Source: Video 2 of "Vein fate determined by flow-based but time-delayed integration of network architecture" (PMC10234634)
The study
The authors film living vein networks of P. polycephalum while they reorganise spontaneously, either as whole networks or as close-ups of single veins. They measure vein radius and internal fluid flow over time, calculate shear rate at the vein wall, and compare the two with a model of vein adaptation.

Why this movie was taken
It is one of the close-up data sets, containing the vein the authors call #K. Microplasmodia were placed on 1.5% agar and covered with a 1 mm agar layer, and the network grew between the layers. No treatment is described. Bright field, single panel, no fluorescent marker; particles naturally present in the cytoplasm serve to measure flow. Stated frame sequence: 5 frames at 600 ms, then 1 frame at 5 s; the longer exposures can appear as bright flashes. Stated scale 0.25 µm per pixel (whether this holds for the 450-pixel file is unsure). Printed clock (h:m:s) runs from 0:01:24 to 2:18:20.

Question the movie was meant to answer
How do the radius of a single vein and the flow inside it behave over time, and how are they related?

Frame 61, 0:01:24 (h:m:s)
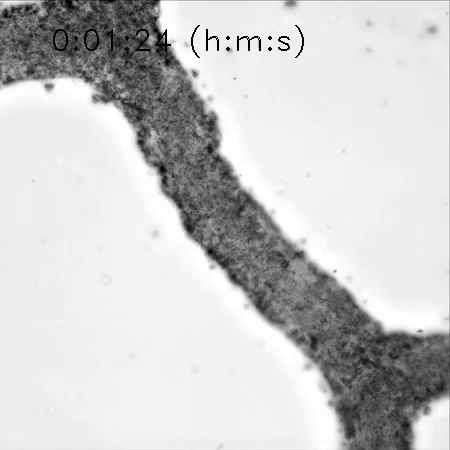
Physarum is a single giant cell with many nuclei, and this vein is one of its tubes, joining two wider junctions of the network. Each vein has a gelled outer wall (ectoplasm) rich in actin and myosin, around a fluid core (endoplasm) that carries nuclei, organelles, nutrients and signals. From other work, the actomyosin wall contracts about every one to two minutes, in waves coordinated across the network, and pumps the endoplasm back and forth. Over tens of minutes veins also widen or shrink, and in the authors' model the wall responds to flow shear with a delay, while pressure from the rest of the network helps decide whether a vein survives. The experiment therefore follows radius and flow together, separating the fast pumping from slow remodelling.

At the start the vein is an established, open-looking conduit: it stays fairly even in width between its junctions and is packed with granular cytoplasm, whose particles can serve as natural flow tracers. Darker, lumpy material along both margins is probably ectoplasm, though wall and lumen have no sharp boundary here. No section is pinched off. A single frame cannot show flow direction, speed or contraction phase, so this is the baseline width for later comparison.

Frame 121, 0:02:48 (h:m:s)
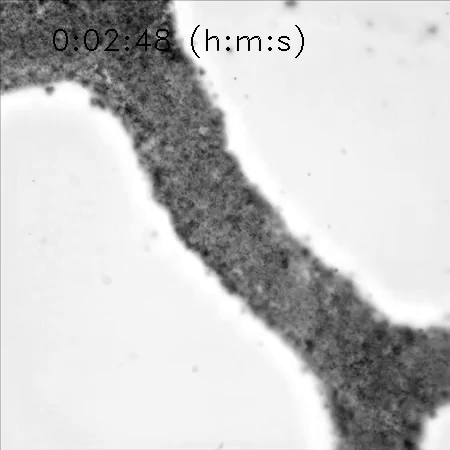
The vein is pumping: it goes through one full cycle of swelling and contraction and then swells again. It widens from 0:01:24 to about 0:01:50, is back near its starting width by 0:02:16, and is wide again at 0:02:48, roughly a quarter wider than at the start. That suggests a period of about a minute, though it is sampled coarsely. Both junctions and their adjoining veins widen and narrow with it, so this stretch acts almost in phase. The added endoplasm therefore probably arrives from parts of the network outside the view, driven by contraction there while the local actomyosin relaxes.

The margins look darker and lumpier when the vein is narrow and smoother when it is wide, as expected if the gelled wall bunches up during contraction and stretches on filling. The opening frame was thus near a contracted phase and is not a neutral baseline; remodelling must be judged from cycle averages. Flow direction cannot be read at this spacing.

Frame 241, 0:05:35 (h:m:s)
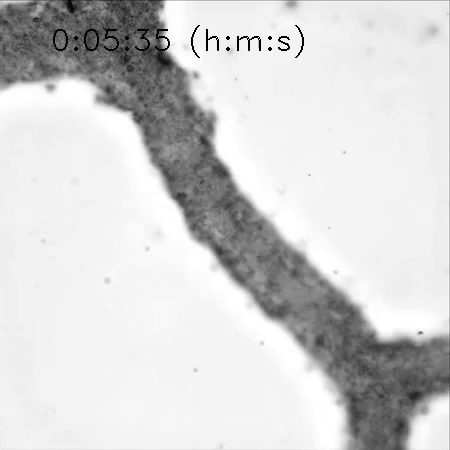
The vein keeps pumping and its contractions become deeper, while it still refills between them. It narrows moderately by 0:03:40, is wide again at 0:04:12, narrows further at 0:04:38, refills by 0:05:04, and is narrowest at 0:05:35, roughly a quarter slimmer than at 0:02:48. The wide phases support a period near one minute. Both margins move inward and the adjoining veins also narrow, so the local actomyosin wall is probably squeezing endoplasm out toward unseen parts of the network.

The contracted vein also transmits more light through its core, probably because less granular cytoplasm lies in the light path: the tube thins in depth as well as in width. Focus softens steadily through this interval, so the less distinct margins at 0:05:35 say little about whether the wall bunches during contraction.

The refilled width hardly changes while successive minima get narrower. The vein is therefore mainly pumping with a larger stroke, which is not yet evidence of lasting shrinkage.

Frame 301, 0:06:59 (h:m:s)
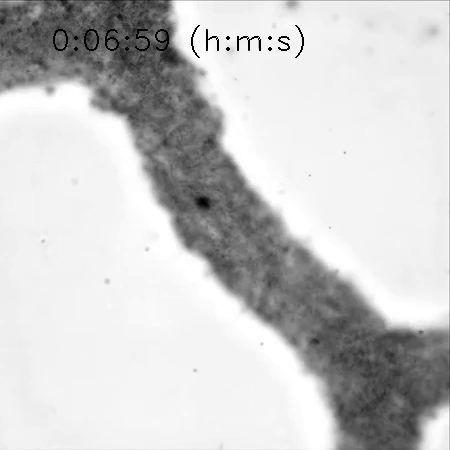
The vein completes another full pumping cycle, so it still recovers from the deep contraction at 0:05:35. It is already refilling at 0:05:46, is wide at 0:06:02, has narrowed to about its earlier minimum by 0:06:28, and is wide again at 0:06:59, roughly 30% broader than at 0:05:35. Wide phases at about 0:05:04, 0:06:02 and 0:06:59 support a period of about one minute. Each refilling now falls a few per cent short of the one before, so a slow decline may be starting beneath the pumping. The lower junction swells too, again suggesting that relaxation of the actomyosin wall lets the whole stretch take in endoplasm from elsewhere.

The cytoplasm also shows transport. A dark inclusion lies at the lower junction at 0:06:02, has shifted slightly toward the vein by 0:06:17, and is not evident at 0:06:28; a similar one sits midway along the vein at 0:06:59. If it is the same inclusion, endoplasm carried it up the vein, possibly with reversals or a detour out of view. Its identity and speed remain uncertain.

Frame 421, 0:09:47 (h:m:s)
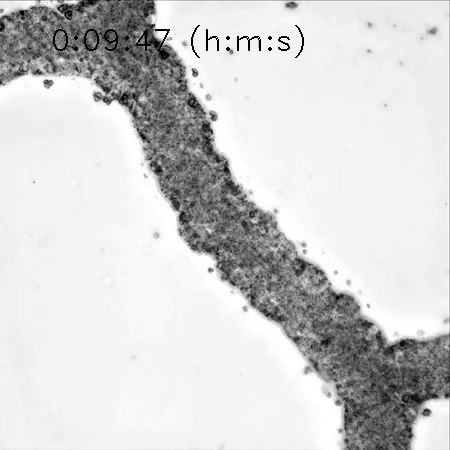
The vein slowly shrinks while it goes on pumping with a large stroke. Both its maxima and its minima fall from cycle to cycle, and averaged over cycles it loses about 5% by 0:09:47, which puts it roughly a tenth below the opening minutes. The fast stroke is still about a third of the upper half's width. Either endoplasm is leaving for parts outside the view or the wall is tightening; width alone cannot say which.

The upper adjoining arm pumps out of step. It is broad at 0:07:25, 0:08:23 and 0:09:16 and slimmer at 0:07:52, 0:08:49 and 0:09:47, running 10–15 s, about a fifth of a cycle, behind the vein. It therefore still fills while the vein empties, so endoplasm may pass between them. The lower branch stays nearly in phase with the vein and is broader at 0:07:52 and 0:08:49, when the arm is slim. Flow was not tracked, so this exchange is tentative.

Grains just outside the wall move in and out with it, mostly by half to nine tenths as far, so they are probably held in a deformable slime sheath. Focus sharpens near 0:07:10, and coarse, lumpy margins then appear in wide and narrow phases alike, so the smoother margins before that were at least partly blur.

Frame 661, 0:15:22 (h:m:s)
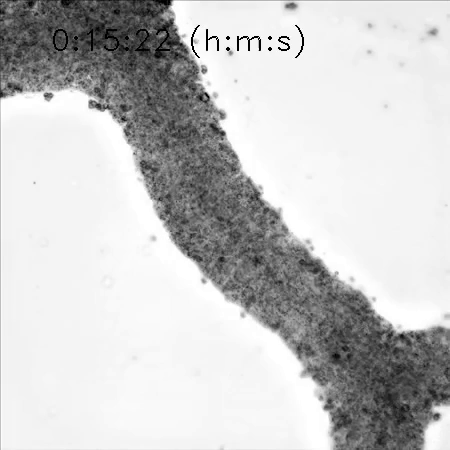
The vein passes its slimmest state and then dilates, beyond what pumping alone explains. Averaged over cycles it is about an eighth narrower near 0:11 than in the opening minutes, and it has regained that lost width by 0:15:22. Both its maxima and its minima climb, so the rise is more than a drift of pumping phase. The vein is also in a wide phase at 0:15:22, which accounts for the rest of its roughly one-quarter gain over 0:09:47. Both junctions fill, and the core darkens against an unchanged background, so the tube has probably thickened in depth too.

Endoplasm has probably come in from outside the view. Slow relaxation or remodelling of the actomyosin wall could hold the new width, as could higher pressure in the network, and the width does not tell these apart.

The lobed margins smooth out during filling while grains outside remain sharp, as expected if a bunched ectoplasmic wall is being stretched. Those grains shift outward with the widening wall while distant debris stays put, which again fits a deformable slime sheath. Flow remains unresolved.

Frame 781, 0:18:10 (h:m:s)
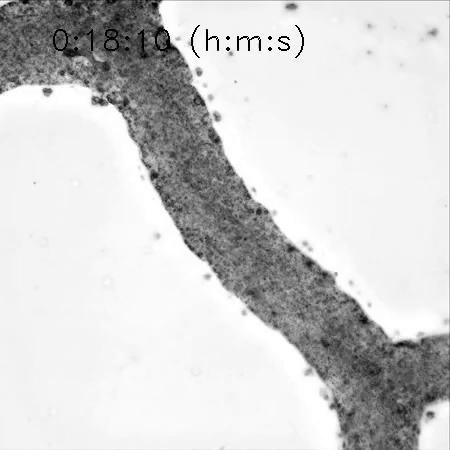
The vein pumps strongly around a mean width that is still rising, so its widening up to 0:15:22 was only partly a filling phase. It contracts by 0:15:48, refills by 0:16:15, is wide at 0:16:46, narrows at 0:17:12, refills by 0:17:39, and by 0:18:10 is about a sixth slimmer than at 0:15:22. Yet this slim state is roughly a quarter wider than the deepest contractions near 0:11, and the cycle average has risen by a further 5%. The long wide spell is one broad cycle peaking near 0:16:33: the rhythm has slowed to about 70 s. The core clears with contraction and darkens on filling, so depth probably changes too. The two junctions follow along.

A dark inclusion near the lower junction barely moves until 0:17:12, then appears about a sixth of a vein width up the vein by 0:17:39. It is probably held in the gelled ectoplasm rather than carried freely by endoplasm, so the carried inclusion I proposed at 0:06:59 is less certain. Grains outside move inward with the wall, though less far, supporting a deformable sheath.

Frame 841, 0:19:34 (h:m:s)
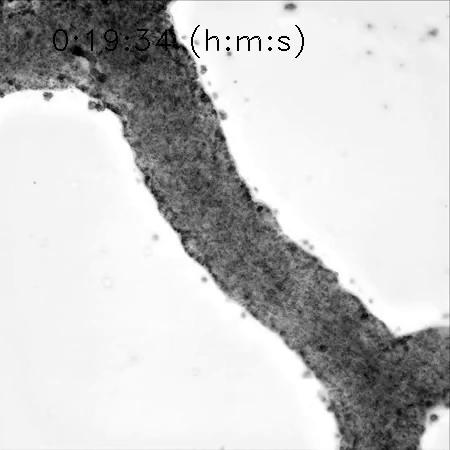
The vein runs through another full pumping cycle and begins the next, while holding its dilated state. From its slim state it is already refilling by 0:18:21, is wide at 0:18:36, has narrowed close to its starting width by 0:19:02, and is filling again at 0:19:34. Averaged over cycles its width has levelled off, so the slow dilation pauses here.

The whole stretch still moves almost in phase. The upper junction runs only about 3–4 s ahead of the lower part of the vein, roughly a twentieth of a cycle, and at 0:19:34 it is already broad and dense while the lower end has barely widened. This fits a contraction wave much longer than the vein. Such a wave could help drive endoplasm along the tube, but flow direction remains unresolved.

A dark body at the inner corner of the upper junction shifts only slightly throughout, so gelled ectoplasm probably holds it. Another appears in the vein's core only at 0:18:36, probably carried by endoplasm.

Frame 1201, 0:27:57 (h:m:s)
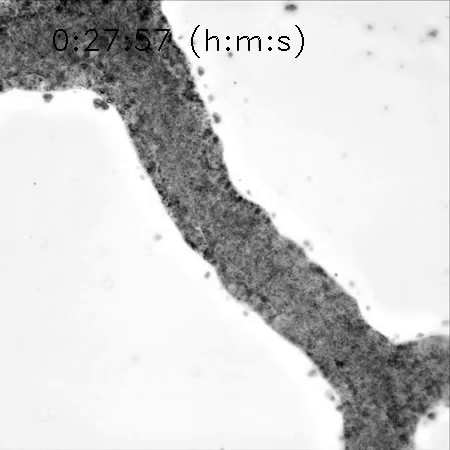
The vein slowly narrows beneath its pumping, and its upper half loses the most width. It broadens by 0:20:58, stays wide through 0:23:45, then narrows until the upper half at 0:27:57 is roughly a fifth slimmer than at its widest. Much of that gradual course is pumping phase: the cycle now lasts about 72 s, so moments 84 s apart step slowly through it. Averaged over cycles, the upper half still loses about 9% and the lower half about 3%, leaving a step at the bend. Actomyosin tone, or wall compliance, probably now differs along this stretch.

The rhythm itself has slowed from about 60 s in the opening minutes, while contractions of the upper half remain deeper than those of the lower half.

The core also looks paler at 0:22:21–0:23:45 while the vein is wide, so my link between width and depth does not always hold; it may have flattened or contained fewer granules.

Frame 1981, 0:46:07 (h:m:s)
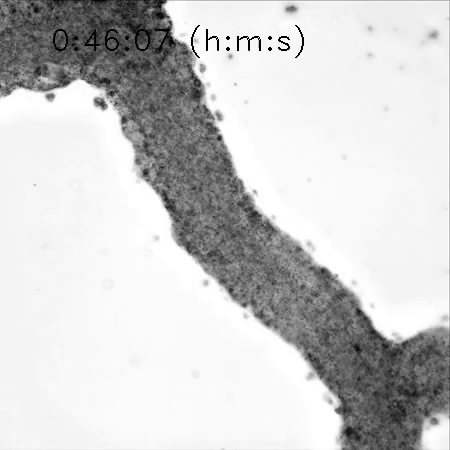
The vein narrows slowly to a low near 0:36 and then recovers, so the slimming of its upper half at 0:27:57 proves reversible. Averaged over cycles it loses about 8% and has regained it by 0:46:07. The alternation seen in its upper half, broader at 0:30:55, slim at 0:33:58, broader at 0:37:02 and slimmer at 0:40:00, is mostly pumping, at about 75 s per cycle. The stroke also weakens to about half that of the opening minutes. The lower junction and its branches are fuller by 0:46:07, so endoplasm has probably come in from outside the view.

The step at the bend persists through wide and slim states until 0:37:02, then largely smooths by 0:40:00. It was therefore probably a slower local difference in wall tone or structure, beyond a momentary contraction phase.

Paler, mottled bands line the core at 0:33:58 and 0:37:02, and by 0:46:07 the inner margin near the upper junction carries pale lobes. These may be granule-poor or vacuole-rich ectoplasm being reshaped, but blebbing is equally possible. In the upper arm, a clear vacuole around a dark body has settled in the wall by about 0:34 and stays there while its contents turn; it may hold engulfed material. Flow remains unmeasured.

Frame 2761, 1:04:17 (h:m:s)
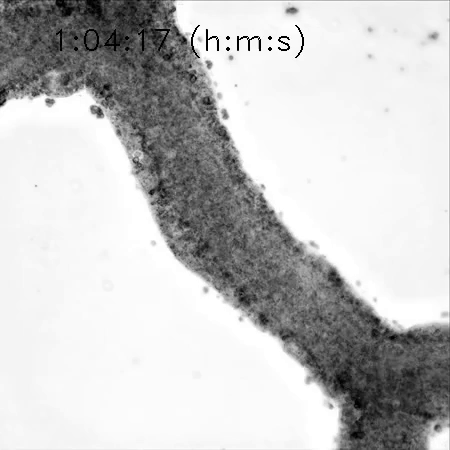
The vein dilates slowly in the second half of this interval, while its wall reshapes. Averaged over cycles its width is flat until about 0:56, then climbs to about 14% above its 0:46:07 level by 1:04:17. Its minima rise even more than its maxima, so this is more than a wide pumping phase, and the rhythm quickens from about 80 s to about 60 s per cycle during the rise. Both junctions are broader too, so endoplasm has probably come in from outside the view. Wall relaxation, remodelling or network pressure could each drive it.

The pale lobes on the inner margin form a notch at 0:49:05, are still there at 0:52:08, then flatten into a pale rim by 1:04:17. That persistence makes brief blebbing less likely and favours granule-poor ectoplasm being stretched or remodelled. A pale, vacuole-like ring is distinct within this wall from about 0:55. The opposite margin grows a shoulder near the lower junction, then a step farther up at 0:58:10, which also smooths out on filling.

The upper arm's vacuole stays in the wall. Its clear space is conspicuous at 0:58:10 and faint at 1:04:17, with the dark contents lying to one side, so it has probably been squashed or turned rather than closed.

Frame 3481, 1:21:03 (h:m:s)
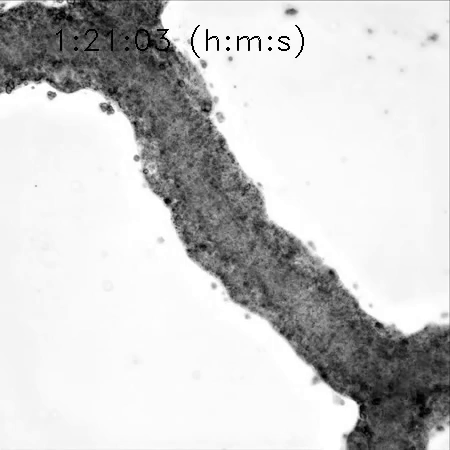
The vein reaches its widest state so far and then begins to decline, while its wall becomes thicker-looking and more uneven. Averaged over cycles it gains a further 8% or so by about 1:11:30, then loses about 9% by 1:21:03. The narrowing at 1:12:40 and refilling at 1:15:27 are pumping phases on top of this, with a cycle of about 72 s. At 1:21:03 the vein is roughly a tenth slimmer than at 1:04:17, mostly because it is in a contracted phase. The adjoining arm and lower branch slim too, so endoplasm has probably left this whole stretch.

At 1:07:04–1:09:52 dark clumps line both sides of a finer-grained core, probably marking the ectoplasm–endoplasm boundary I earlier called indistinct; flow blur could also smooth the core. A pale, vacuole-like body keeps its place in the inner wall, as expected if gel holds it.

A step on the outer margin near the bend survives the refill at 1:15:27 and deepens, so wall stiffness or tone probably differs there. The upper arm's vacuole persists throughout, with its dark contents turning from side to side. At 1:21:03 it is faint and the margin bulges around it, probably because the slim arm's wall presses on it.

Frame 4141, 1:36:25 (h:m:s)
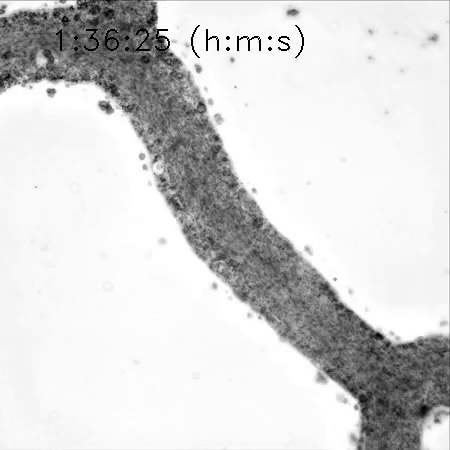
The vein continues a slow decline, with a brief recovery on the way, while its wall settles into a smoother outline. Averaged over cycles it narrows by about 12% between 1:21:03 and 1:36:25, pausing near 1:30. It is still slim at 1:26:07, wide by 1:28:44, about widest at 1:31:16, when a wide pumping phase adds to the recovery, and still broad at 1:33:48. By 1:36:25, in a contracted phase, it is roughly a fifth slimmer than at its widest and also slimmer than at 1:21:03. The junctions narrow and pale too, so endoplasm has probably left the whole stretch.

The outer step near the bend weakens during filling but stays gone at 1:36:25 despite the slim state. Stretching therefore cannot fully explain smooth margins, as I suggested earlier; the ectoplasm has probably been remodelled, or its tone has evened out.

The upper arm's vacuole is clear by 1:26:07 and rounds up by 1:33:48. By 1:36:25 it has left the margin and lies about a fifth of the arm's width deeper, nearer the core. The gel around it has probably loosened.

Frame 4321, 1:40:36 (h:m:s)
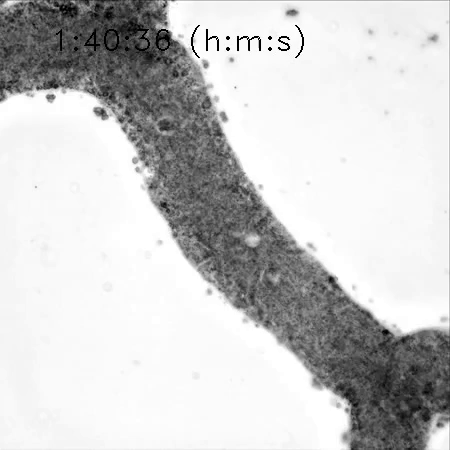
The vein pumps rapidly through several contractions and refillings, and its average width begins to recover from the slow low near 1:36–1:37. It is wide at 1:37:07–1:37:49, slimmest at 1:38:31, partly refilled by 1:39:13, and by 1:40:36 roughly a fifth wider than at the start, partly through pumping phase. Moments 42 s apart skip some contractions: the cycle has shortened to just under one minute, from 70 s or more. The cycle average gains about 6%. Both junctions fill with the vein, so endoplasm probably enters from outside the view.

At peak contraction the core pales between wall zones rich in dark clumps, as expected if the squeezed lumen thins while gelled ectoplasm stays. The pale body in the inner wall keeps its place, but a rimmed, vacuole-like body appears in mid-core at 1:39:55, and differently placed pale and dark bodies follow at 1:40:36. Endoplasm probably carries these, although none can be matched between moments.

The upper arm's vacuole is gone by about 1:36:40, within some 15 s of lying free of the margin, and does not return. So abrupt a loss after more than an hour in the wall suggests that endoplasm swept it away.

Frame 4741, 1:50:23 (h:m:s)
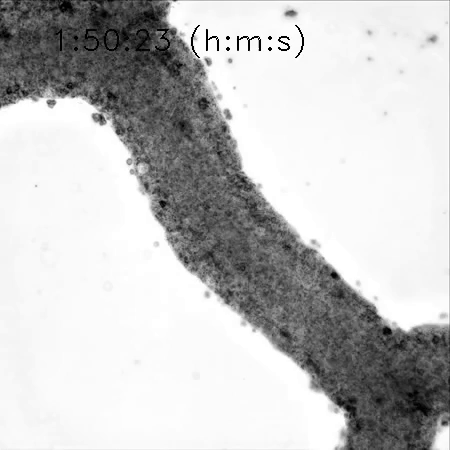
The vein dilates slowly and then levels off, while a local irregularity in its wall returns. Averaged over cycles it gains about 9% over the interval, reaching a plateau by about 1:45. It is in slimmer phases at 1:42:11–1:43:50, broad at 1:45:30, and by 1:50:23, in a wide phase, roughly a sixth wider than at that low. Maxima and minima rise together, so this is more than pumping. The upper arm widens too, so endoplasm has probably entered from outside the view.

Dark clumps flank a smoother core, most clearly at 1:47:04 in a broad vein, so this layering is not specific to contraction. It probably marks granular ectoplasm around moving endoplasm, perhaps smoothed by flow blur. The bodies in mid-core at 1:40:36 are gone by 1:42:11, as expected if endoplasm carried them.

The pale body in the inner wall stays put and looks rounder and fully rimmed by 1:47:04, favouring a vacuole held in gel. The outer step near the bend reappears by 1:45:30, correcting my view that the wall had settled smoother; its local tone or structure probably changes reversibly.

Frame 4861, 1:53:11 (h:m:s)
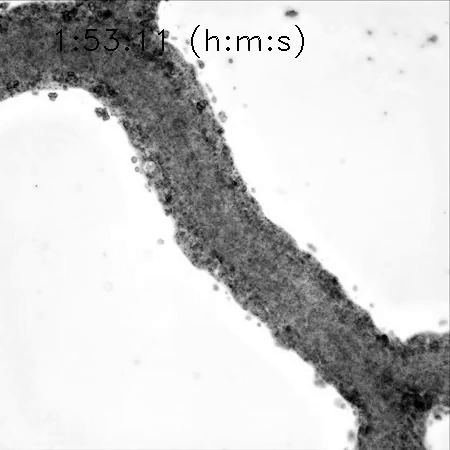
The vein pumps steadily and starts to shrink, ending the interval contracted. It is wide at 1:50:23, slightly slimmer at 1:50:50, wide at 1:51:16, slimmer from 1:51:47 to 1:52:13, near full width again close to 1:52:30, and by 1:53:11 roughly a sixth slimmer than at the start. Cycles last about 55 to 70 s. The minima deepen from one cycle to the next while the maxima only begin to slip, and averaged over cycles the vein loses about 5%. The upper arm and lower branch shrink too, so the actomyosin walls have probably squeezed endoplasm out toward unseen parts of the network.

Shoulders on both margins at the bend are shallow at 1:51:16 and pronounced at 1:53:11, suggesting that ectoplasm contracts or buckles unevenly here. The pale wall vacuole and nearby outside grains move inward with the margin, as expected for a gel-held body and a deformable sheath.

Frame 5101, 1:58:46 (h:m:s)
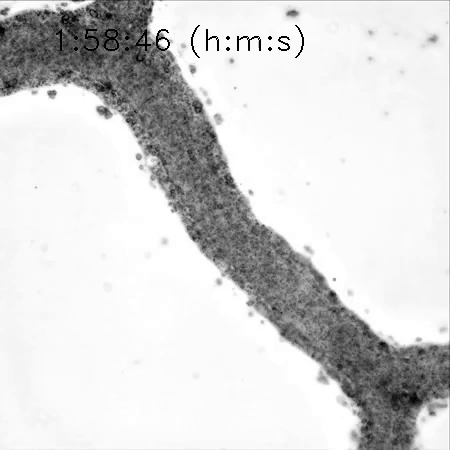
The vein shrinks slowly while it keeps pumping. Every refilling now falls short of the last and every contraction goes deeper, so averaged over cycles the vein loses about 15% in less than six minutes, too steadily for a drift of pumping phase. At matching moments it stays nearly as broad as at 1:53:11 through 1:55:01, then narrows step by step, and by 1:58:46 is roughly a fifth slimmer. The fast stroke grows as the vein slims. The lower junction's branches slim as well, so endoplasm has probably left the whole stretch, though tightening of the wall could also be the cause.

The wall changes too: dark clumps along the lower half thin out, leaving a more uniform texture. Ectoplasm may be liquefying and leaving with the endoplasm, though a focus change could contribute. The inner shoulder at the bend flattens as the vein slims while the outer one persists, so my link between shoulders and contraction was too simple.

A small grain stays put as the lower outer wall retreats from it, confirming inward movement. The pale wall vacuole ends at the very margin with its rim indistinct; it may be opening or being left behind.

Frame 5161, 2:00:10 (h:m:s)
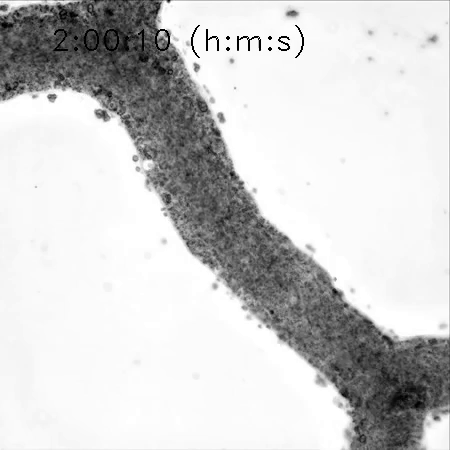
The vein refills within its pumping cycle but stays near the bottom of the slow shrinkage I suspected at 1:58:46. It widens through 1:59:13–1:59:28, slims partly by 1:59:39, and is wide again at 2:00:10, roughly a sixth broader than at the start. Even when full it is clearly slimmer than when full at 1:50:23, and its cycle average is about as low as near 0:36. The cycle is just under one minute. Both junctions and their arms fill in each wide phase, and the upper junction's cytoplasm darkens, so endoplasm has probably entered from outside the view as the actomyosin wall relaxed.

The pale wall vacuole moves in and out with the inner margin and keeps a clear, round rim, which weakens my suggestion that it was opening. A dark, ring-like body in the opposite wall also follows its margin, as expected for gel-held ectoplasm. The outer step at the bend becomes shallower on filling, probably because the wall is stretched.

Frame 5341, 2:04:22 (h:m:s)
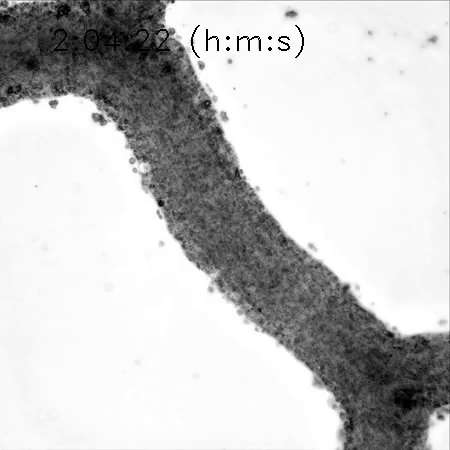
The vein pumps repeatedly and slowly dilates. It narrows by roughly a tenth at 2:00:52, refills to a broad state by 2:02:16, slims modestly through 2:03:40, and at 2:04:22 is about an eighth wider than at 2:00:10. Maxima and minima climb together, and averaged over cycles the vein gains about 9%, so it is recovering from its low near 1:59. The wide states 126 s apart are two cycles of just over a minute. Both junctions and their branches are broader too, and the upper junction is denser, so endoplasm has probably entered from outside the view.

In the contraction at 2:00:52, dark clumps flank a paler, smoother core, as expected if gelled ectoplasm surrounds a thinned lumen, perhaps with flow blur. The outer margin is lobed when slimmer but smooth at 2:02:16 and 2:04:22, and the step at the bend fades, probably as the wall stretches. The pale vacuole and dark bodies in both walls follow their margins, while a dark mass in the lower junction hardly moves; gel probably holds them all.

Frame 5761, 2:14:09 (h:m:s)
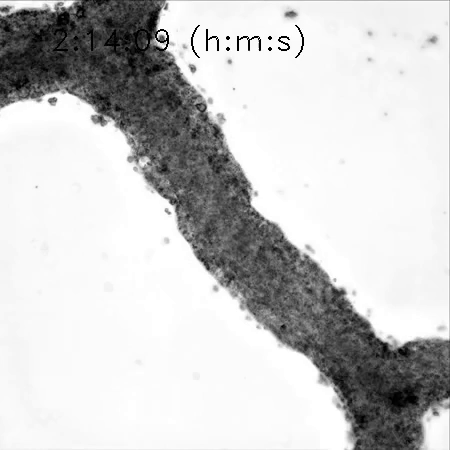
The vein dilates a little further and then begins to narrow again, ending slim with a two-sided waist at the bend. It is slim at 2:05:56, wide at 2:07:36, still broad at 2:09:15, slimmer at 2:10:50, and by 2:14:09 its waist is about a fifth narrower than at 2:04:22, while the lower half loses only about a tenth. Averaged over cycles, the vein gains about 6% to a peak near 2:10, then gives back most of that; the slim states at 2:05:56 and 2:14:09 are mainly pumping phases. The lower branches slim with the vein at the end, so endoplasm has probably left the whole stretch.

The outer step is present at 2:05:56, fades on filling and deepens again on emptying. The inner notch opposite, beside a dark wall body, is new in this interval and barely present at 2:05:56 despite similar slimness. Emptying alone therefore does not explain it; ectoplasm probably contracts or buckles locally there. The dark body moves inward with the wall, as expected if gel holds it, whereas the pale vacuole shifts little.

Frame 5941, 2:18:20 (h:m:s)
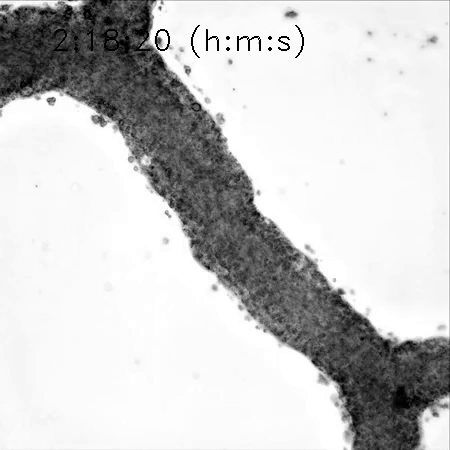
The vein keeps pumping to the end, but with a weaker, slower stroke and a slowly falling average width. It refills by 2:14:51, slims slightly by 2:15:32, is broad at 2:16:14, slim by 2:16:56, and only partly refilled at 2:18:20. These swings are about a tenth of its width, and the cycle has lengthened to roughly 70–80 s. Averaged over cycles the vein loses about 6%. Both halves slim and refill together, so the stretch still acts as a unit.

The inner constriction at the bend now lies farther toward the lower junction, with a shoulder below it, while the pale wall vacuole keeps its place. The ectoplasm is probably contracting or buckling at a changing site, rather than forming a fixed scar. The dark mass in the lower junction stays put but looks more compact, as expected if deforming gel holds it.

The vein ends open and connected, with a cycle-averaged width within about 5% of the opening minutes but a fifth below its peak near 1:11. Its slow swings in radius have thus proved reversible so far; their relation to flow still requires particle tracking.

